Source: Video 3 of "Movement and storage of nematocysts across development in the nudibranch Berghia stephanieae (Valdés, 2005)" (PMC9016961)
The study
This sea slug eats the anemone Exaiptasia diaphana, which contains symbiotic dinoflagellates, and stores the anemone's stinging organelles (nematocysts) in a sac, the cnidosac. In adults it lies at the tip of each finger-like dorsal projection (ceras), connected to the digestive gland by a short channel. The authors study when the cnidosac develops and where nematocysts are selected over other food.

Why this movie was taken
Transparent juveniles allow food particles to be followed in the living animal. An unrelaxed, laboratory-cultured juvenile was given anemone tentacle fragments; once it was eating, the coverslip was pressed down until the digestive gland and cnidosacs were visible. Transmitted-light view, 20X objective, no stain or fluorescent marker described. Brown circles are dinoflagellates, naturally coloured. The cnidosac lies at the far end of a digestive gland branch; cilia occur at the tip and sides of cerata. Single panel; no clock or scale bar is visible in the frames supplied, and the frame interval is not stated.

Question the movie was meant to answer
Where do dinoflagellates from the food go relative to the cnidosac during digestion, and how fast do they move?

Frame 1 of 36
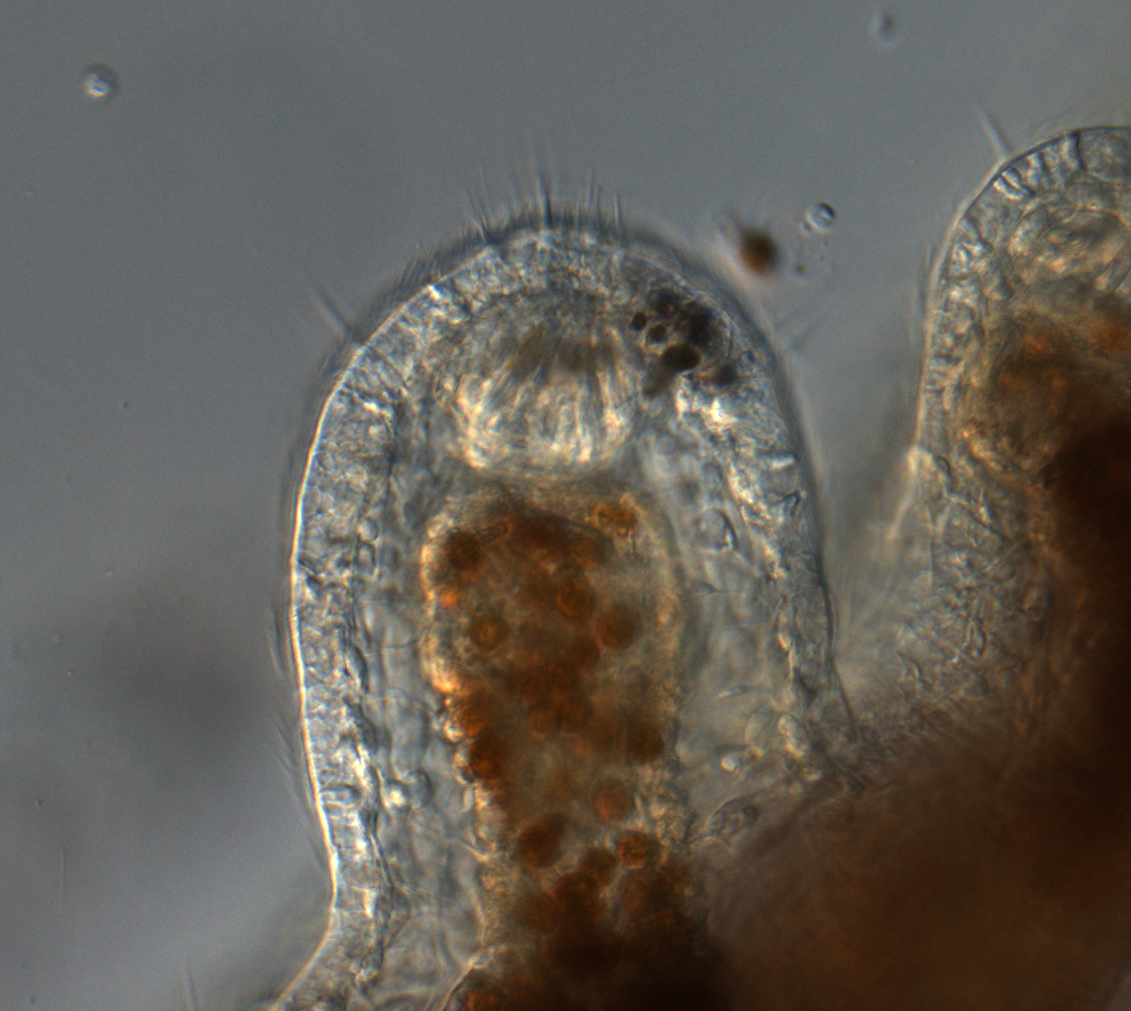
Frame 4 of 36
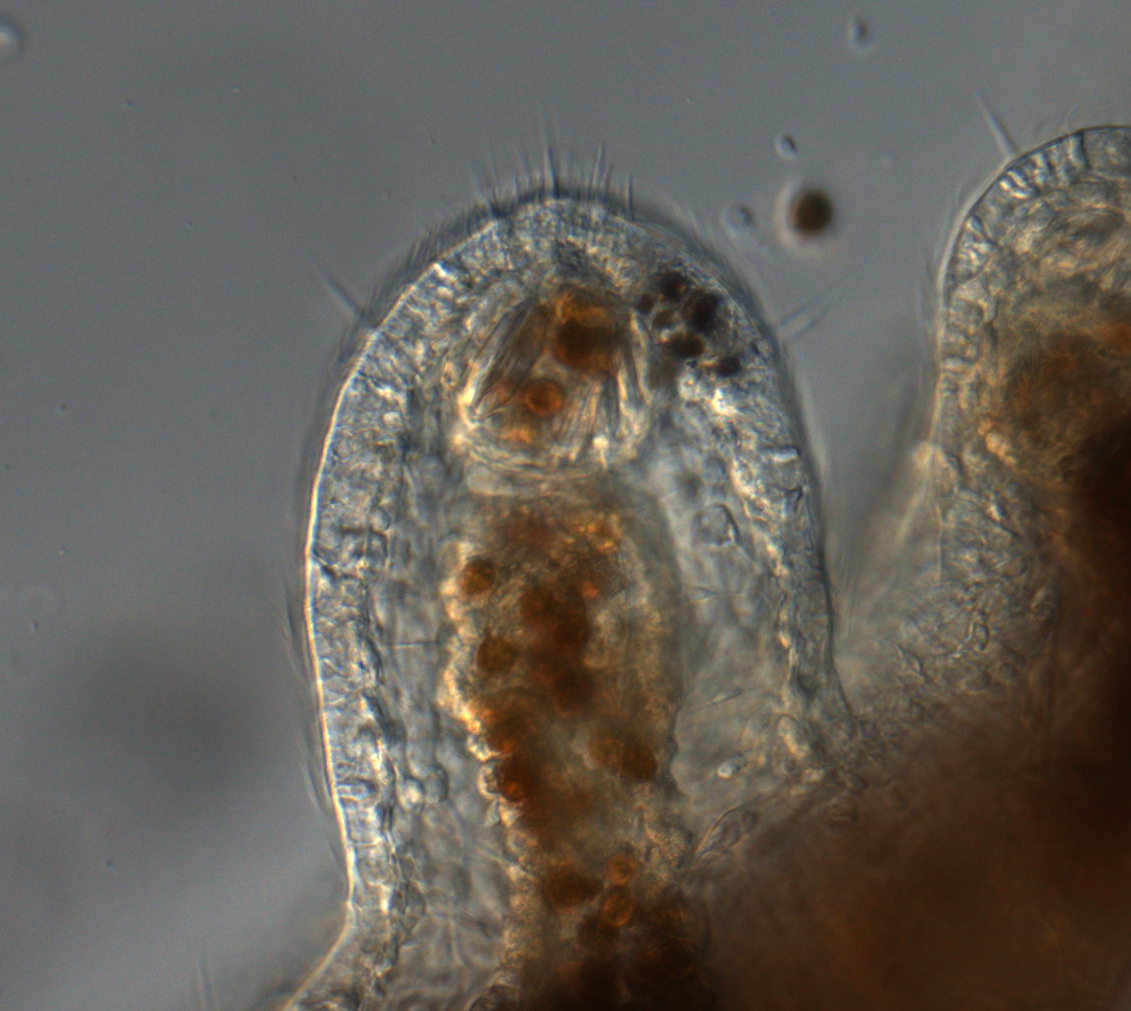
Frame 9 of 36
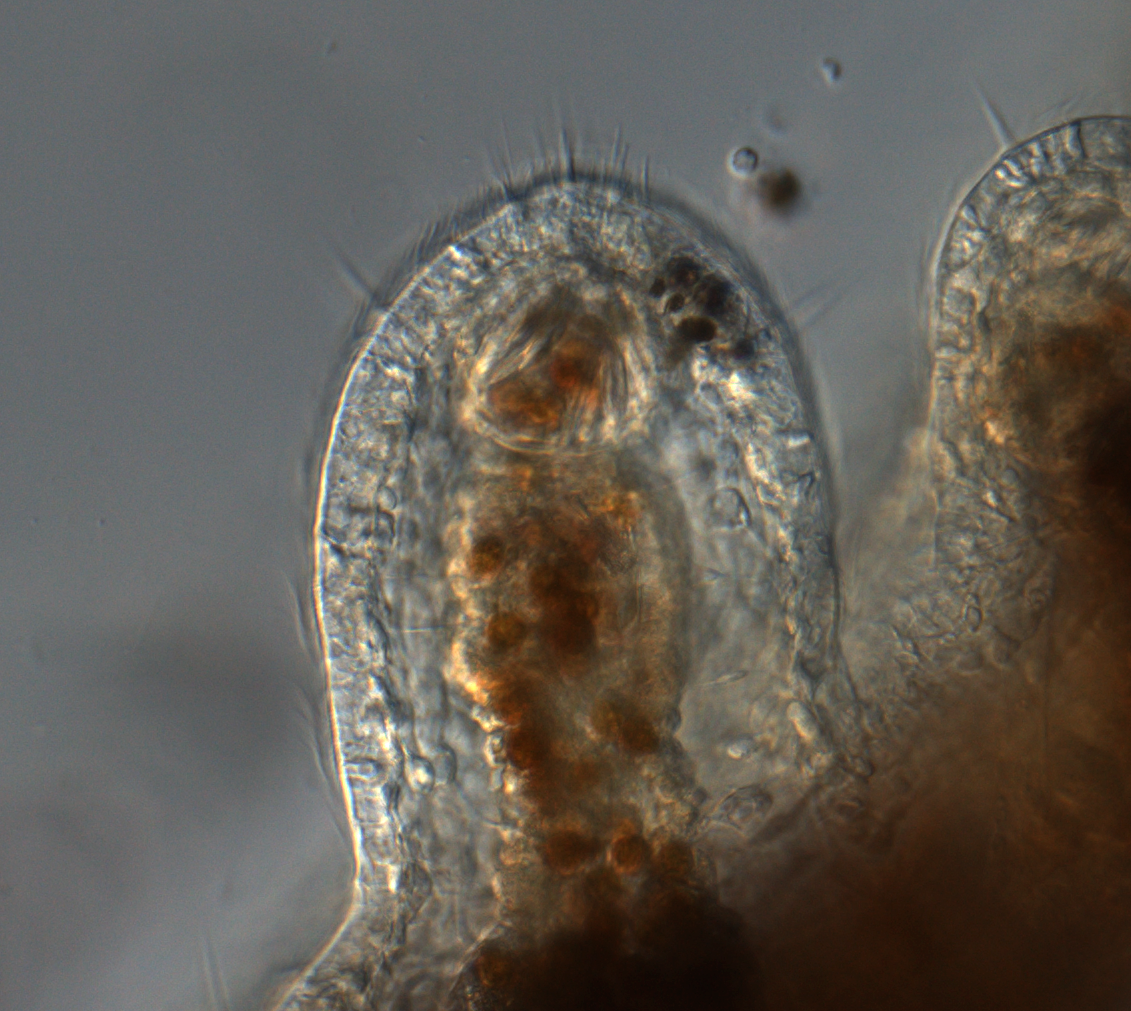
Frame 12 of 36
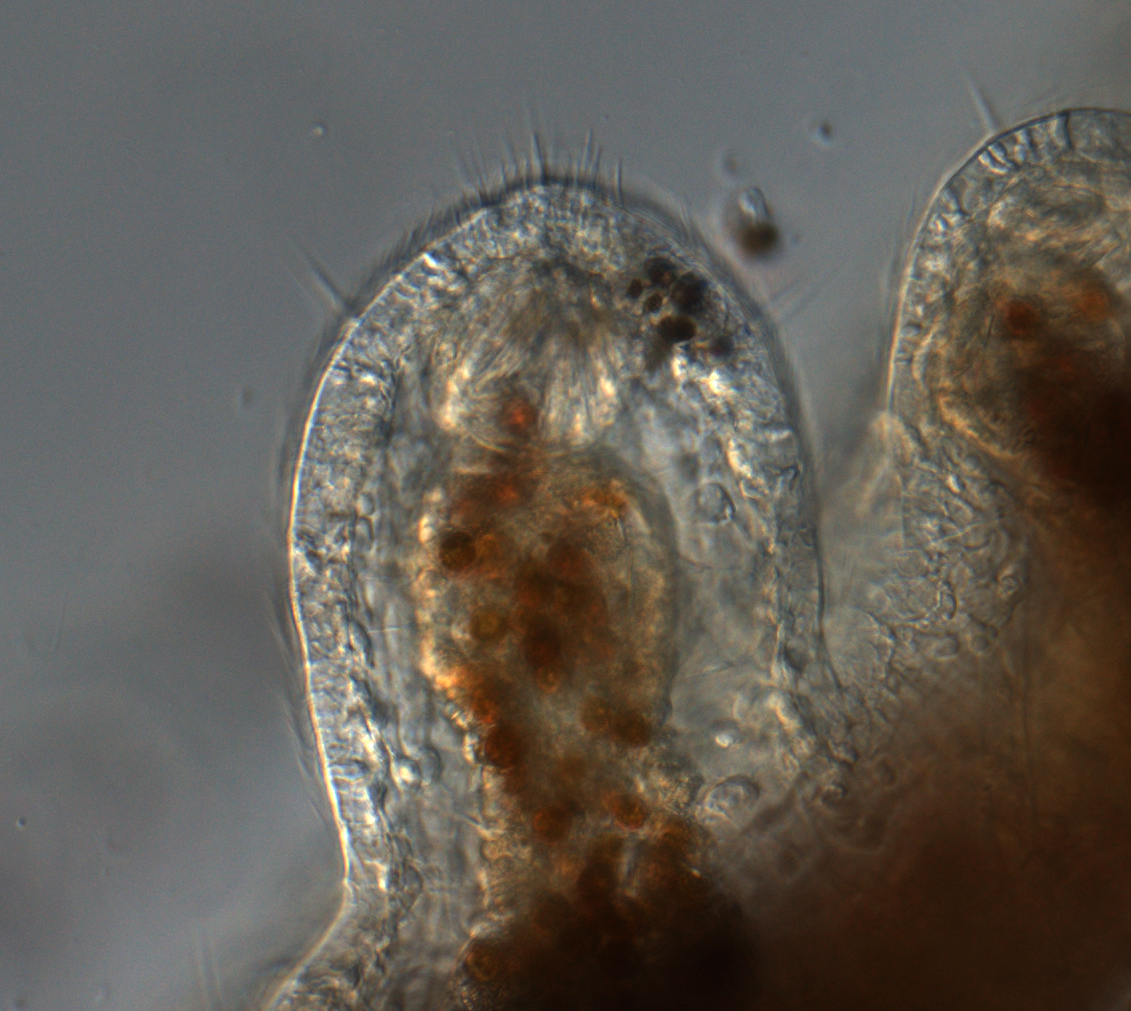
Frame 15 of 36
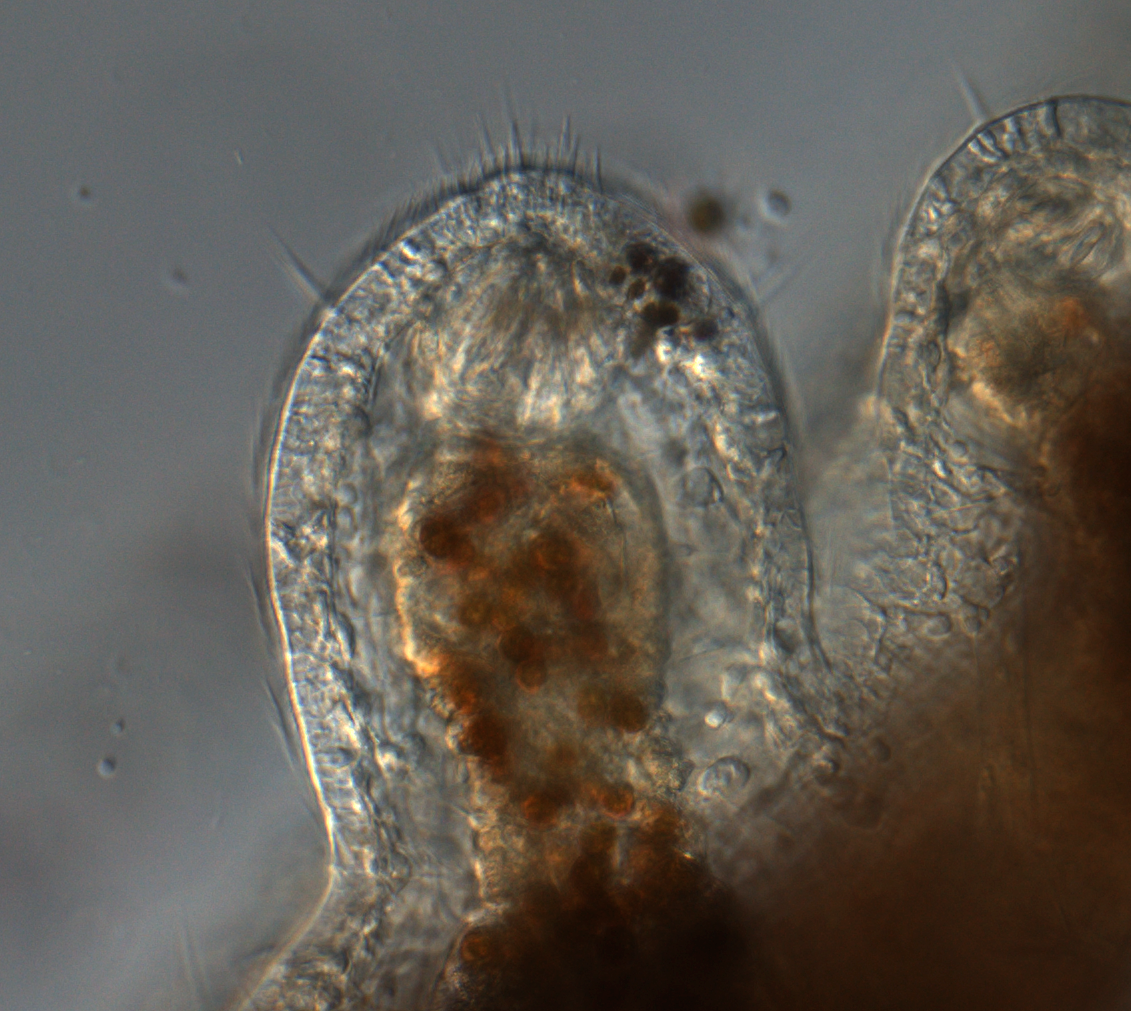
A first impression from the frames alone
A larger gland contraction fails to fill the sac, while a smaller one filled it. Frames: gland narrowing of about 12% by frame 7 accompanies bulk entry of algae into the sac. In frames 21-29 the branch narrows by about a quarter, then at its base, yet no alga visibly crosses the pale band and loose food goes toward the body. Inference: gland squeeze alone does not decide whether food reaches the sac. Either the channel is actively gated, perhaps by sphincter-like muscle, or the direction of flow depends on whether the branch's base is open. Switching between a 'load sac' stroke and an 'empty to body' stroke would be a control point for sampling food. Coverslip pressure, or a channel leaving the focal plane, are alternatives.

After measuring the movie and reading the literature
Not every gut squeeze fills the stinging-cell sac
In three films of young Berghia sea slugs, only two of the six gut-branch squeezes checked frame by frame pushed visible food into the sac that stores stolen stinging capsules, and how strong the squeeze was did not tell which ones would; why is untested.

What cannot be tested comes first: no movie measures muscle or pressure at the cnidosac entrance, so an active gate is an inference. What can be tested is whether squeezes of the gut branch deliver visible food to the sac. In six squeezes scored, from one ceras in each of three movies, two did and four did not.

The first reader's pair holds. In the main movie the sac's orange index rises from 0.066 to 0.222 in stroke 1, returns to baseline by frame 15, and stays at 0.0647 (SD 0.0015) afterwards; a single pasted alga would raise it by about six SD. Stroke 2 is larger at the tip and mid-branch, but not clearly at the base. The sac widens 17% in stroke 1 and 4% in stroke 2, so a little clear fluid may have crossed. The movie starts at or after the onset of stroke 1, so that stroke may be underestimated.

Additional file 3 shows both outcomes in one branch: a first squeeze with nothing visible entering, and a second that sends a nematocyst through an open channel while the sac swells and brightens. Here the larger squeeze loads, opposite to the main movie and as simple pressure would predict. Additional file 2 adds two squeezes without entry, in which the gland tip draws away from the sac. That retraction might pinch the neck with no dedicated gate.

The idea of separate 'load' and 'empty to body' strokes is too simple: nematocysts run bodyward during the loading squeeze of Additional file 3. In the main movie base algae also seem to move bodyward in stroke 1, read by eye because tracking failed.

I favour channel or sac state acting with squeeze pressure, at about 50%. Passive flow and geometry come close, at about 35%: stroke 2 runs tip-first while the base stays wide. Lack of free food at the mouth could explain some non-loading squeezes, but not easily the main one, where algae packed the tip.

The paper already says that the channel opens and closes with gut contractions and that food moves both ways, and cites a sphincter; fixed Fionidae have a strong one. Its figures show only the loading squeezes of these two movies. What remains new is small: in these juveniles non-loading squeezes occur in all three movies, and squeeze size does not consistently predict entry in the two movies that allow comparison.

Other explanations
1. Passive hydraulics or geometry: wave direction, an open base, or the gland tip retracting and pinching the neck sets the outcome. About 35%. For: main stroke 2 is tip-first with the base wide until the tip empties; the gland tip draws away from the sac in both Additional file 2 squeezes and in main frames 22-30. Against: in Additional file 3 the sac loads while other contents go bodyward and the gland also draws back.
2. Pressure threshold alone: about 5%. For: size order in Additional file 3. Against: size order in the main movie. Width in one plane is not pressure, and stroke 1 may be cut short.
3. Sac tone or fullness: part of the best explanation, not separable. For: the main sac tightens from 188 to 157 px over frames 6-19. Against: it holds no algae before either stroke.
4. Focus or coverslip pressure: about 10%. Against: sac contents stay sharp and one in-focus alga would be detected.
5. Chance, no free food at the mouth: possible for Additional file 3 squeeze 1 and Additional file 2, where free food near the mouth was sparse; less likely in main frames 19-20, where algae packed the tip.

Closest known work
PMC9016961 (source; opened, passages plus 12,000 characters) is nearest: same movies, channel opening and closing with gut contractions, food moving both ways. Left as new: contractions without visible entry (4 of 6), and the lack of a consistent relation to squeeze size.
PMC9670572 (opened, passages): fixed Fionidae, entrance 'surrounded by a strong, muscular sphincter'. Differs: other family, no flow.
PMC6234619 (opened, passages): entrance anatomy varies; 'possible that the entrance may be temporary in some taxa'; only inferred in Berghia stephanieae. Differs: no live transport.
PMC12205514 (opened, passages): gene expression; narrow entrance mentioned, no transport.
PMC12590869 (not opened; abstract opening only): nematocyst incorporation in another aeolid.

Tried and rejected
Optical flow followed walls and the alignment point, not food. Tracking of base algae failed. Gland apex by colour threshold was contaminated by algae in the channel. Additional file 3 widths at columns 560, 600 and 1000 or beyond are unreliable. Additional file 2 tracking slipped (minimum score 0.44), so squeezes there were scored by eye only; further narrowings in its width trace were sampled in just a few frames and are not counted. Rejected: that squeeze size alone predicts loading; that loading and body-emptying are exclusive strokes. My first report called Additional file 2 not testable; dense viewing showed that two squeezes can be scored.

